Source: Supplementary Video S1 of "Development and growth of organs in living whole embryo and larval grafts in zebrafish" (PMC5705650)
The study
The authors place whole living zebrafish embryos or larvae under the abdominal skin of adult immunodeficient rag1 mutant zebrafish, which do not reject foreign tissue, and later examine the grafts and their organs.

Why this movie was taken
It is part of the basic description of embryos grafted at 72 hours post-fertilization (hpf), just after hatching. It shows one such graft in its recipient 2 months after transplantation. The paper gives recipients as adult rag1 mutant males; the donor's genotype is not stated for this movie. It is a single colour view with no fluorescent marker described, apparently ordinary reflected light, so colours should be those of the tissue and bright white spots are probably glare. A printed label with an upward arrow reads "Heart of the grafted embryo"; no other structure is labelled. How the graft was exposed for filming is not stated. No clock or scale bar is visible in the frames supplied, and the frame interval and playback speed are not given.

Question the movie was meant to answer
What is the state of the grafted animal, and in particular of the labelled heart region, after 2 months in the host?

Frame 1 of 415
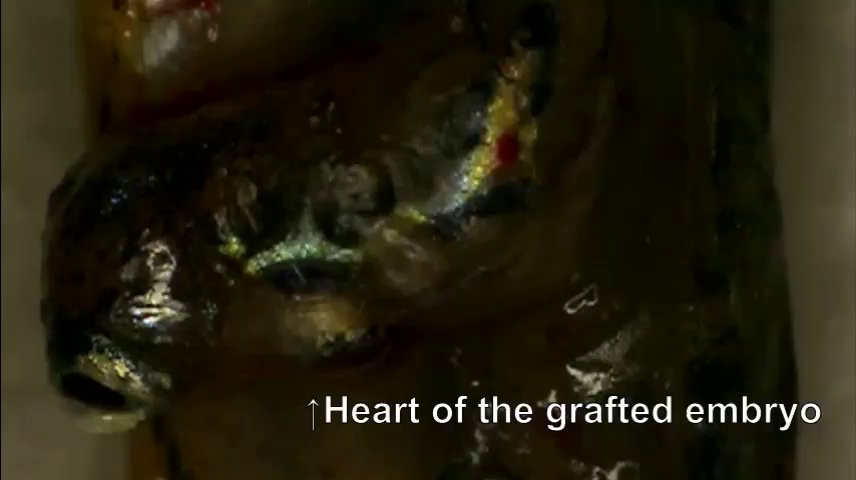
The system is a zebrafish living inside another zebrafish: an animal grafted at 72 hpf, just after hatching, now 2 months under the abdominal skin of an adult rag1 mutant. The host lacks functional T and B cells, so it cannot mount adaptive rejection, though innate cells, including NK-like cells, remain (PMC3435260). At grafting, a donor heart would already have been beating for about two days, with an atrium filling a ventricle that ejects toward the gills. Enclosed in host tissue, the graft cannot feed or ventilate its gills normally, so it probably depends on host vessels or diffusion for oxygen and nutrients.

The graft has persisted as an organised fish rather than a scar. Its head bulges from the host's abdomen and carries an eye, with a black pupil in a shiny iris. Behind a domed, melanophore-dotted head the body bends away, with shiny, yellow-tinged bands beside dark ones, as iridophores, xanthophores and melanophores would make. The shiny rim above the labelled region could be gill cover or body stripe. A compact red spot on the trunk probably marks blood, whose owner cannot be told.

The label points toward a pale, rounded area beneath that rim, with a speckled lower edge bordering a dark, reddish crescent. No chambers can be resolved, and a single frame cannot show beating; the movie will test whether this region contracts rhythmically, independently of host movement.

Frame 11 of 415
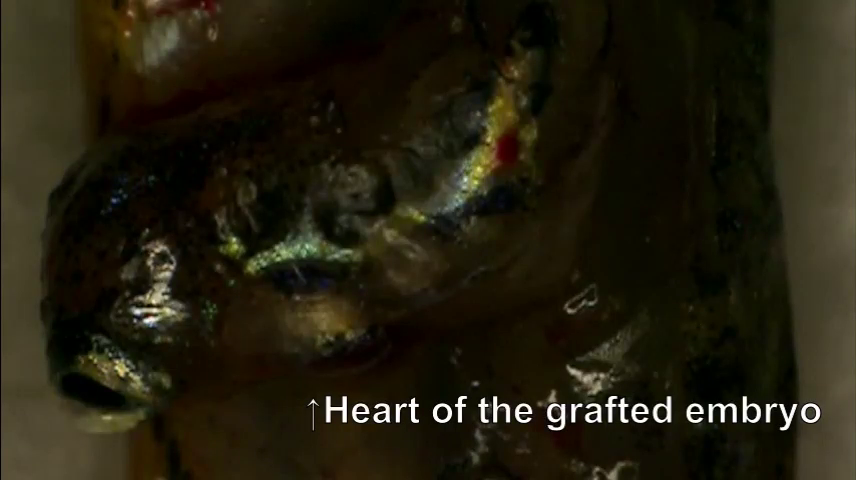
The graft shows no resolvable contraction over these ten frames: the labelled pale region, the shiny rim above it and the red spot all keep their shape and place, and neither graft nor host shifts. This does not mean the heart has stopped. Hearts of young zebrafish usually beat about two to three times per second, so if the movie plays in real time at an ordinary video rate, this interval may cover only about one beat or less, including a pause while the ventricle refills. A small wall movement could also be hidden beneath overlying tissue. The stillness does give a steady baseline, because no host breathing or body movement is pulling on the graft here.

The dark and bluish specks become crisper across the graft without moving, which probably reflects the video settling rather than melanophores or iridophores rearranging their contents so quickly.

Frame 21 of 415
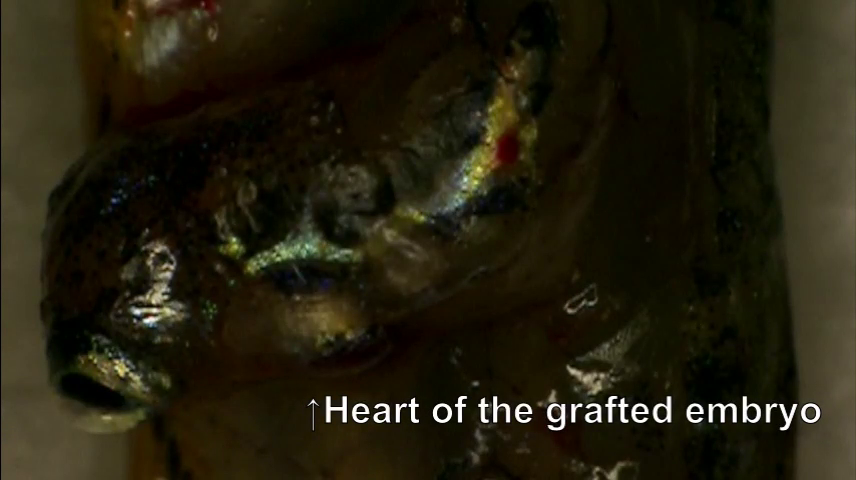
The grafted heart still shows no resolvable beat, and neither animal makes a clear movement. The pale labelled area keeps its outline beneath the shiny, iridophore-like rim, and the graft stays fixed against the host's flank.

About 20 frames have now passed. If playback is real time at 25-30 frames per second, that is roughly 0.7-0.8 seconds, long enough for one or two beats at a normal rate for a young zebrafish. The stillness therefore counts slightly more than before, but a slow heart, a weak contraction, slowed playback or overlying opaque tissue could still explain it. Anaesthesia, which probably would be used to hold the host this still, can also slow fish hearts.

The red spot looks a little sharper but does not fill and empty in a repeated cycle, so it gives no evidence of pulsatile flow; it could be pooled blood or a vessel too dense to show moving cells.

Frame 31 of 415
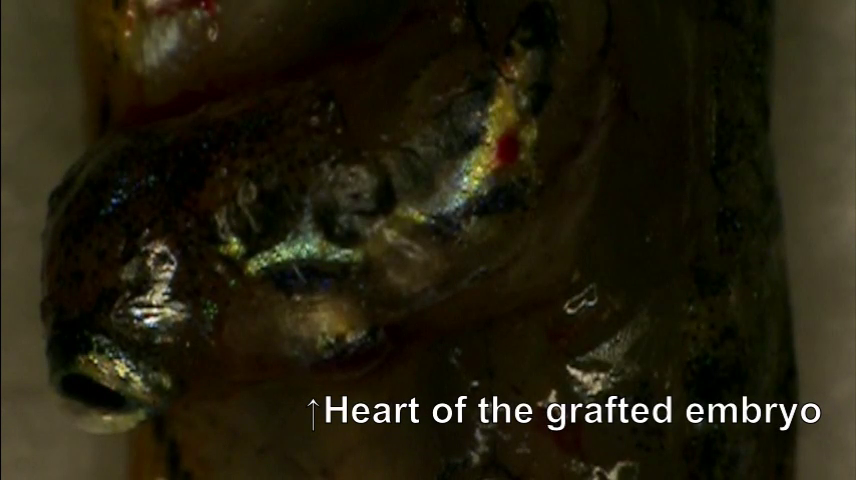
The grafted heart region now moves abruptly, which probably is the start of a heartbeat. After staying still up to about frame 27, the speckled lower edge of the labelled area shifts outward and brightens, and the dark, reddish crescent beneath it shifts the same way, so that most of the stroke is made by frame 31. A muscular wall contracting under thin reflective tissue would produce so fast a displacement from a long rest; a chamber suddenly filling could also do it, so I cannot yet name the phase.

The shiny rim above follows slightly in the same direction, and so does the graft's head, as if the heart tugs on the tissue around it. The host's flank does not follow, which makes host breathing or a twitch an unlikely driver. One stroke could still be an isolated movement; a return and regular repeats at this place would show self-pacing heart muscle.

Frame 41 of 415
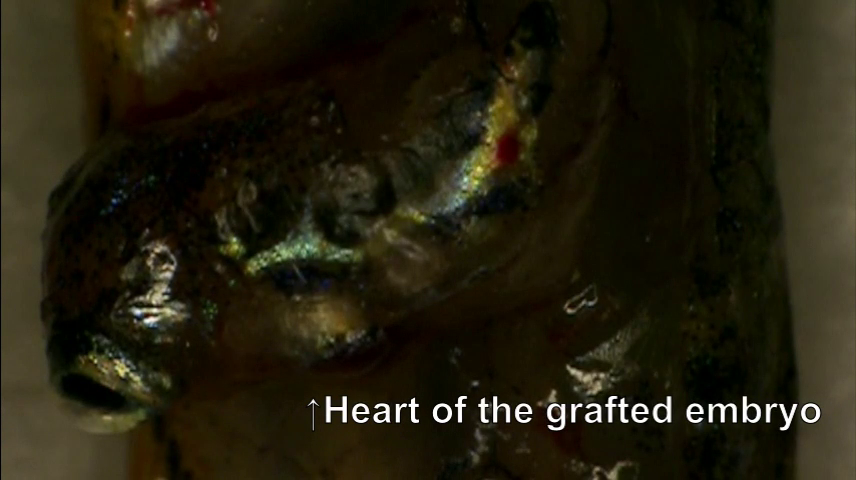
The grafted heart region completes its outward stroke, holds it, and begins to return, as expected of one slow contraction and relaxation. The speckled lower edge and the reddish crescent reach their outermost position by about frame 33, stay there until about frame 39, and by frame 41 have started to move back. The crescent is carried along with the edge and keeps roughly the same width, so there is no visible emptying of a blood-filled space. The graft's head holds its small shift for the same time, while the host's flank does not follow.

The movement began near frame 28, so this is the only beat in 41 frames. If the movie plays in real time at 25-30 frames per second, about 1.4-1.6 seconds have passed, enough for two or three beats at the adult zebrafish's roughly 100 per minute (PMC7219707). A slow heart, perhaps cooled, anaesthetised or short of oxygen, or slowed playback, would explain one beat in that time.

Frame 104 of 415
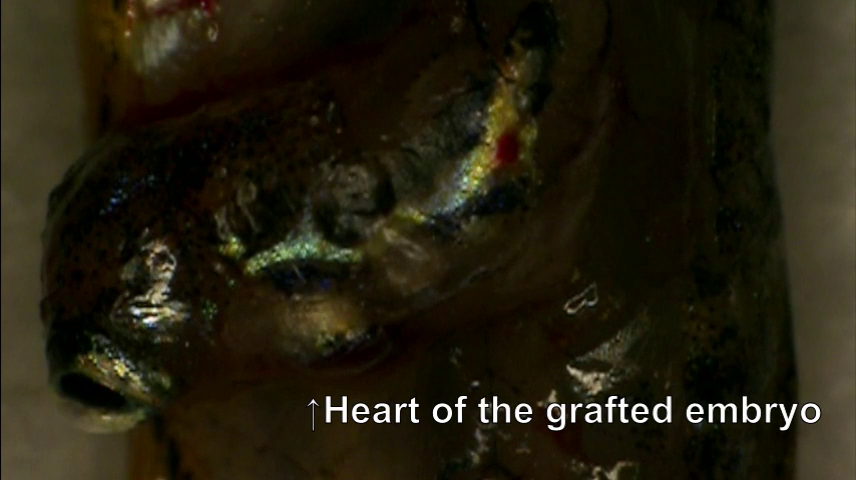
The grafted heart is beating slowly beneath the labelled tissue: a second stroke repeats the first at the same place and with the same shape. The first beat finishes its return by about frame 47 and the region rests. Near frame 66 the speckled edge and the reddish crescent again move outward, reach full excursion by about frame 73, hold until about frame 80, and are back by about frame 89, after which they rest to frame 104. The quick outward move, slower return and long rest suit contraction, relaxation and diastole, although chambers and flow remain unresolved.

The shiny rim and the graft's head shift in time with the edge but much less far, so the heart region appears to be the source and the rest of the graft is tugged. The host's flank does not follow.

The two strokes are about 40 frames apart. At an assumed real-time 25-30 frames per second, that would be about 38-45 beats per minute, slow beside the roughly 100 of an adult zebrafish heart (PMC7219707). Anaesthesia, cooling or low oxygen could explain it, as could altered playback.

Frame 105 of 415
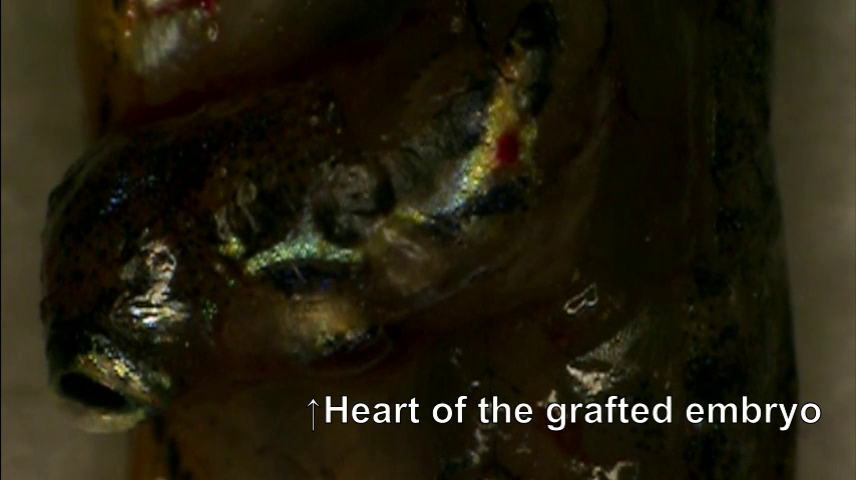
The grafted heart does not visibly change between these two frames, because it is in the rest between beats. The speckled lower edge of the labelled area is drawn in, where it has been since the previous stroke returned near frame 89, and the reddish crescent beneath it holds the same curved border and tone. The host is still too, with the pigment along its flank keeping its place.

This neither strengthens nor weakens the slow-beat reading. One frame is only a small fraction of a cycle of about 40 frames, and a resting heart wall would barely move; a heart that was not beating would look the same over this step. The rate still rests on one interval between two beats and an assumed playback speed.

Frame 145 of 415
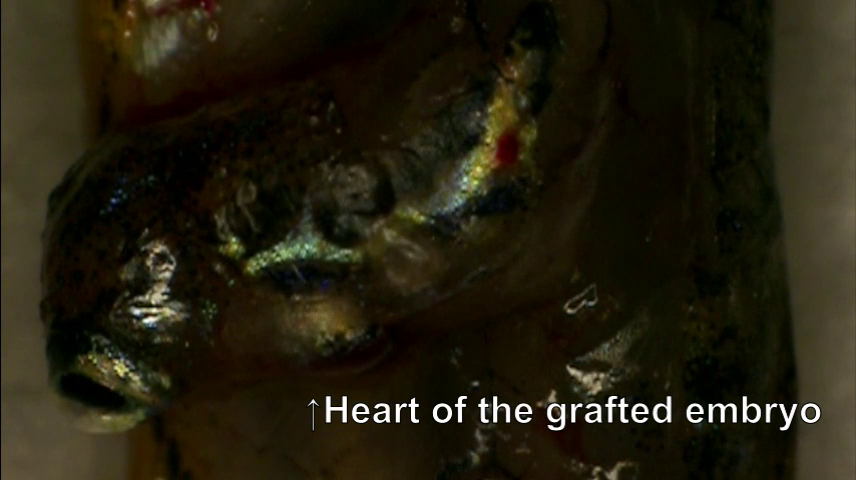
The grafted heart beats a third time, and its rhythm now looks regular. The speckled lower edge and the reddish crescent begin to move outward near frame 108, reach full excursion by about frame 113, hold until about frame 120, and return by about frame 131. They then rest, so frame 145 shows nearly the same relaxed state as frame 105. This stroke comes about 41 frames after the one before and has the same quick start and slower return, as expected when pacemaker cells trigger a whole wall of cardiac muscle each time.

The graft's head and the shiny rim again shift slightly with each phase, pulled from the heart region, while the host's flank holds still. The crescent moves with the edge rather than being covered by it and keeps about the same width, so it may be part of the moving heart or the tissue stretched over it. Neither chambers nor flow are resolved, and this slow, recurring beat supports living cardiac muscle after 2 months without showing what it pumps.

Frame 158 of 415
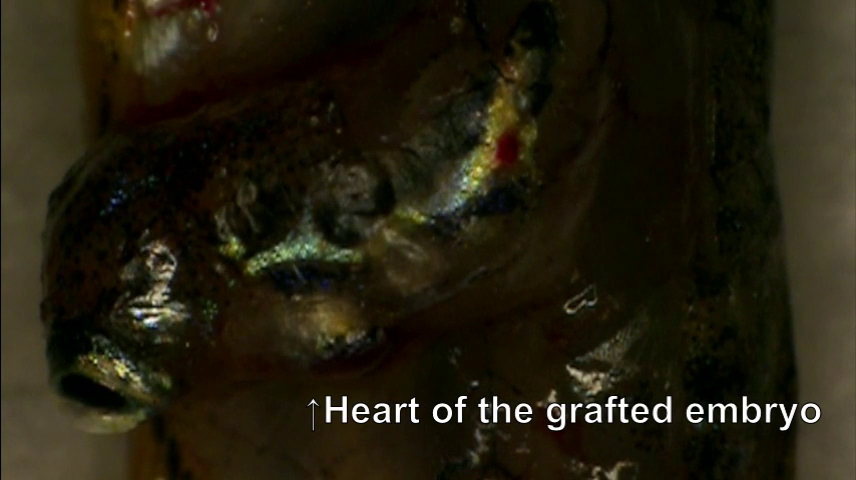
The grafted heart makes its fourth beat, caught here from rest to full stroke. The speckled lower edge is still drawn in at frame 145, begins to move outward at about frame 148, and reaches its outermost, brightest position by about frame 153, where it is held at frame 158. The reddish crescent below moves outward with it, and its curved outer border becomes fainter. The interval since the third stroke is about 40 frames, matching the earlier ones.

The stroke takes only about five frames to develop, which suits cardiac muscle activated almost together by a spreading impulse. Its outward direction could mean that a contracting heart swings against the body wall, or that a chamber fills against it, so the surface alone cannot assign systole. The shiny rim and the graft's head shift slightly at the same time, and the host's flank does not, so the movement arises within the graft rather than from host breathing.

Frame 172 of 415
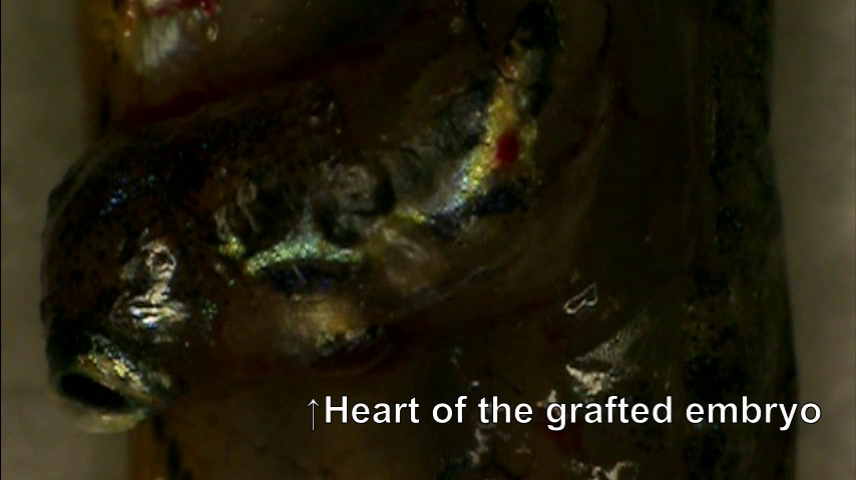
The grafted heart completes its fourth beat and relaxes. The speckled lower edge of the labelled area, held outward and bright through about frame 160, draws in and dims over the next nine or so frames; the reddish crescent moves back with it and its curved outer border becomes clear again. Both are close to their resting state by about frame 169 and change little to frame 172. The graft's head and the shiny rim give back their small shift at the same time, and the host's flank takes no part.

Counting from about frame 148, the tissue has moved out and back in roughly 21 frames, about half of the 40-frame cycle, leaving the other half for rest. The return is slower than the outward stroke, as relaxation of heart muscle and the recoil of stretched tissue would be, which makes the quick stroke the likelier systole. The crescent keeps about the same width throughout, so neither filling nor ejection of blood can be read from it.

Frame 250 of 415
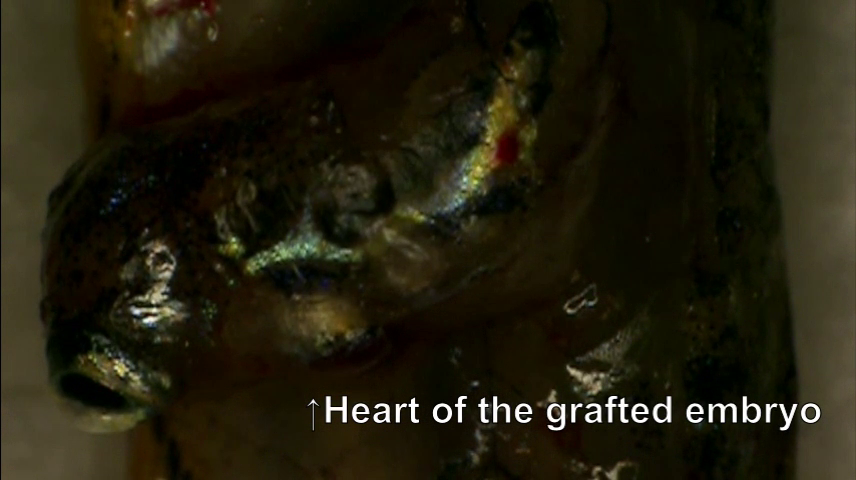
The grafted heart keeps a steady rhythm, making two more beats while its overall state stays the same. The speckled lower edge and the reddish crescent move outward from about frame 188 and again from about frame 228. Each stroke develops in about five frames, is held for about seven, and returns over about ten, so frame 250 catches the end of the second return. These strokes fall 40 frames after the ones before, and their size matches the earlier beats. Such even spacing is what heart muscle driven by its own pacemaker cells would give; host movement would be expected to shift host tissue too, and the host's flank stays still.

The graft's head and shiny rim rock slightly with each beat, in the same direction as the heart edge but much less far. The labelled region does not swell, collapse or blanch, so nothing suggests the heart is failing during filming, but its output and blood flow remain unresolved.

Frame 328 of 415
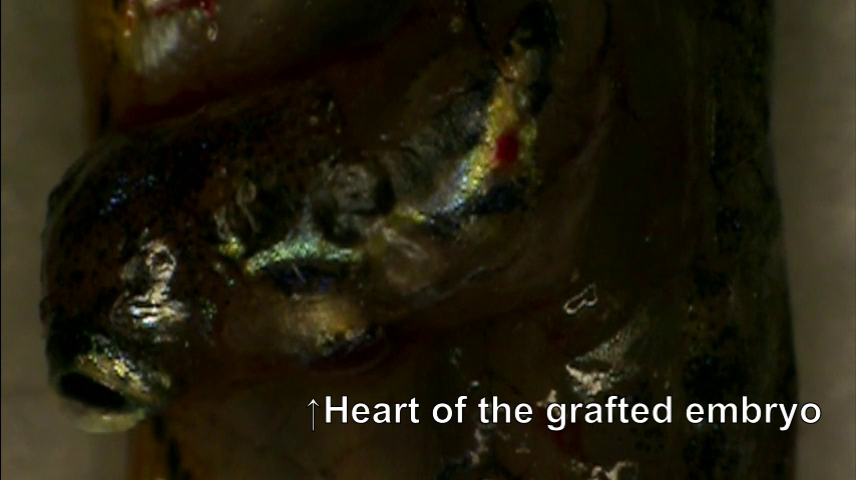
The grafted heart beats twice more without weakening, as expected if its own pacemaker cells drive it and its muscle still gets enough oxygen. The speckled lower edge and the reddish crescent move outward from about frame 268, returning by about frame 287, and again from about frame 307. In the second beat the edge is at its outermost and brightest around frames 313-318 and is nearly back at rest by frame 328. The strokes come about 40 and 38 frames after the ones before, so the rhythm stays close to even, with a small early shift in the second.

The pale area, the shiny rim and the red spot otherwise look as they did at frame 250, and the rim and the graft's head still rock slightly with the beat while the host's flank does not. This steady local contraction shows that the heart region remains active; it does not show that the heart pumps blood usefully.

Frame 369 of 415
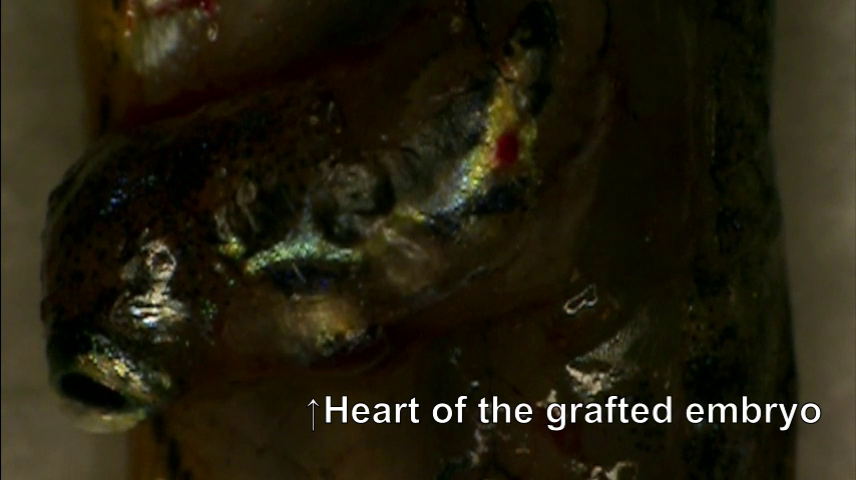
The grafted heart makes one beat in this interval, slightly late. After finishing its previous return by about frame 329 and resting, the speckled lower edge and the reddish crescent move outward at about frame 350, are fully displaced by about frame 355, and begin to return after about frame 360. At frame 369 they are about three-quarters of the way back, with the crescent's curved outer border reappearing. The stroke comes about 43 frames after the one before, which itself came a little early at 38, so the pacemaker varies by a few frames rather than skipping. Some beat-to-beat variation is normal in anaesthetised zebrafish, more than in mice or humans (PMC7219707).

The graft's head and shiny rim rock slightly with the beat; the host's flank stays still and the red spot keeps its size. Persistent, near-regular contraction fits cardiac muscle that still paces itself and is supplied with oxygen after 2 months. Whether it drives blood through the graft, or whether host vessels do, remains unresolved.

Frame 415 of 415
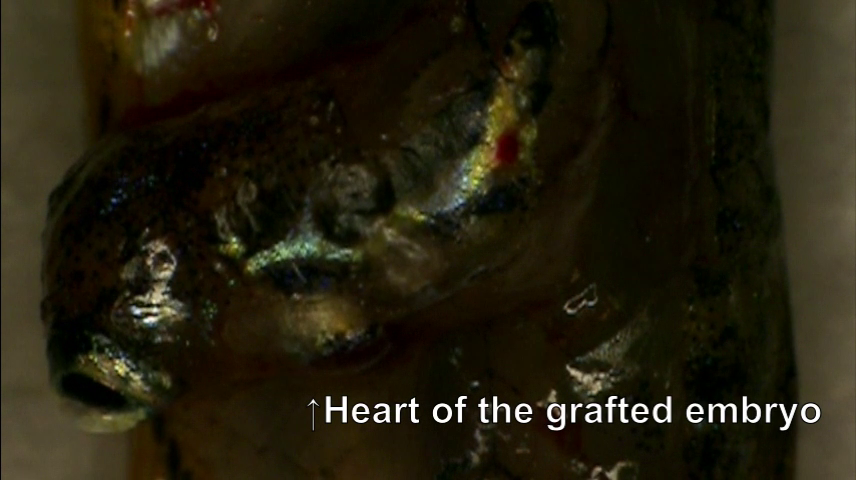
The grafted heart keeps beating to the end of the movie. From frame 369 it finishes relaxing and rests, then makes a last stroke beginning near frame 390: the speckled lower edge and the reddish crescent move outward by about frame 395, hold until about frame 402, and are back by about frame 411, leaving frame 415 at rest. The stroke comes 40 frames after the previous one and is as large as the first ones seen, so the contraction has not faded.

In all, ten beats have passed, one every 40 frames or so with a spread of only a frame or two. Each is largest in the labelled region, and the graft's head and shiny rim follow weakly while the host's flank does not, so a heart within the graft explains them best. Donor heart muscle has therefore probably stayed excitable, self-paced and nourished for 2 months without gill ventilation or feeding, likely by exchange with host tissue or vessels. True rate depends on the unknown playback speed, and chamber sequence, blood flow and any vascular link to the host are not shown.

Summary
A zebrafish grafted at 72 hpf persists after 2 months beneath the skin of an adult rag1 mutant, which lacks the functional T and B cells needed for adaptive rejection. Without feeding or normal gill ventilation, the graft probably exchanges oxygen and nutrients with host tissue or vessels, but that exchange is not seen.

The graft is an organised fish, with an eye, a domed pigmented head and a bent trunk carrying melanophore-like and iridophore-like bands. Its labelled heart region beats ten times. The strokes begin near frames 28, 67, 108, 148, 188, 228, 268, 307, 350 and 390, a mean of 40.4 frames apart with a standard deviation of 1.4. In each, the speckled edge and the reddish crescent beside it move outward together in about five frames, hold for about seven, return over about ten and then rest. The quick stroke is probably contraction and the rest diastole, but the surface alone cannot prove this.

The kymograph crosses the graft's head, away from the heart. Its slight undulations recur with the beat, because the head is rocked a little with each stroke. Playback speed is unknown; at 25-30 frames per second in real time the rate would be about 37-45 beats per minute, against about 100 in adult zebrafish (PMC7219707).

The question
The movie answers much of it. The grafted animal survives as a structured, pigmented body (frames 1-415), and its labelled heart region beats regularly, with no loss of excursion from the first stroke (frames 28-47) to the last (frames 390-411). This agrees with the authors' description of a beating heart. The movement is largest at the label. The shiny rim and the graft's head follow in the same direction at roughly a fifth to a third of the distance, while the host's upper abdomen and flank show no measurable movement. Host breathing or the host's own heartbeat is therefore an unlikely driver.

What it does not show is pumping. The crescent keeps about the same width in stroke and rest, so no filling or emptying is visible. Chamber sequence, blood flow and connection to host vessels are unresolved, and heart identity rests on the label as well as the rhythm.

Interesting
1. The graft is bulky relative to the host's trunk, probably much deeper-bodied than a 72 hpf larva. A µCT movie from the same study shows a 72 hpf graft with a domed, ossified skull and a bent vertebral column, so growth and bone formation are likelier than swelling alone, although whether it is the same animal is not stated. Moderately confident; there is no scale bar. Serial size measurements, histology and EdU labelling would separate growth from fluid.

2. Dense dark spots and broad iridescent bands suggest that pigment cells expanded or matured after grafting. Adult pigment patterning normally depends partly on thyroid hormone (PMC6588384), which host or graft could supply here. Moderately confident in the pigment, low confidence in the hormone. Donors with pigment-lineage reporters, grafted into normal or thyroid-ablated hosts, would test this.

3. The beat seems slow, yet regular. If playback is real time, anaesthesia, cooling, low oxygen or missing nerve input could each slow the pacemaker. Low confidence, because the frame rate is not given. Timed recordings of graft and host hearts together, at controlled temperature with and without anaesthetic, would show whether the graft's rate is its own; differently labelled donor and host red cells would show whether it moves blood and whether the compact red spot, which keeps its size throughout, is flowing or pooled.

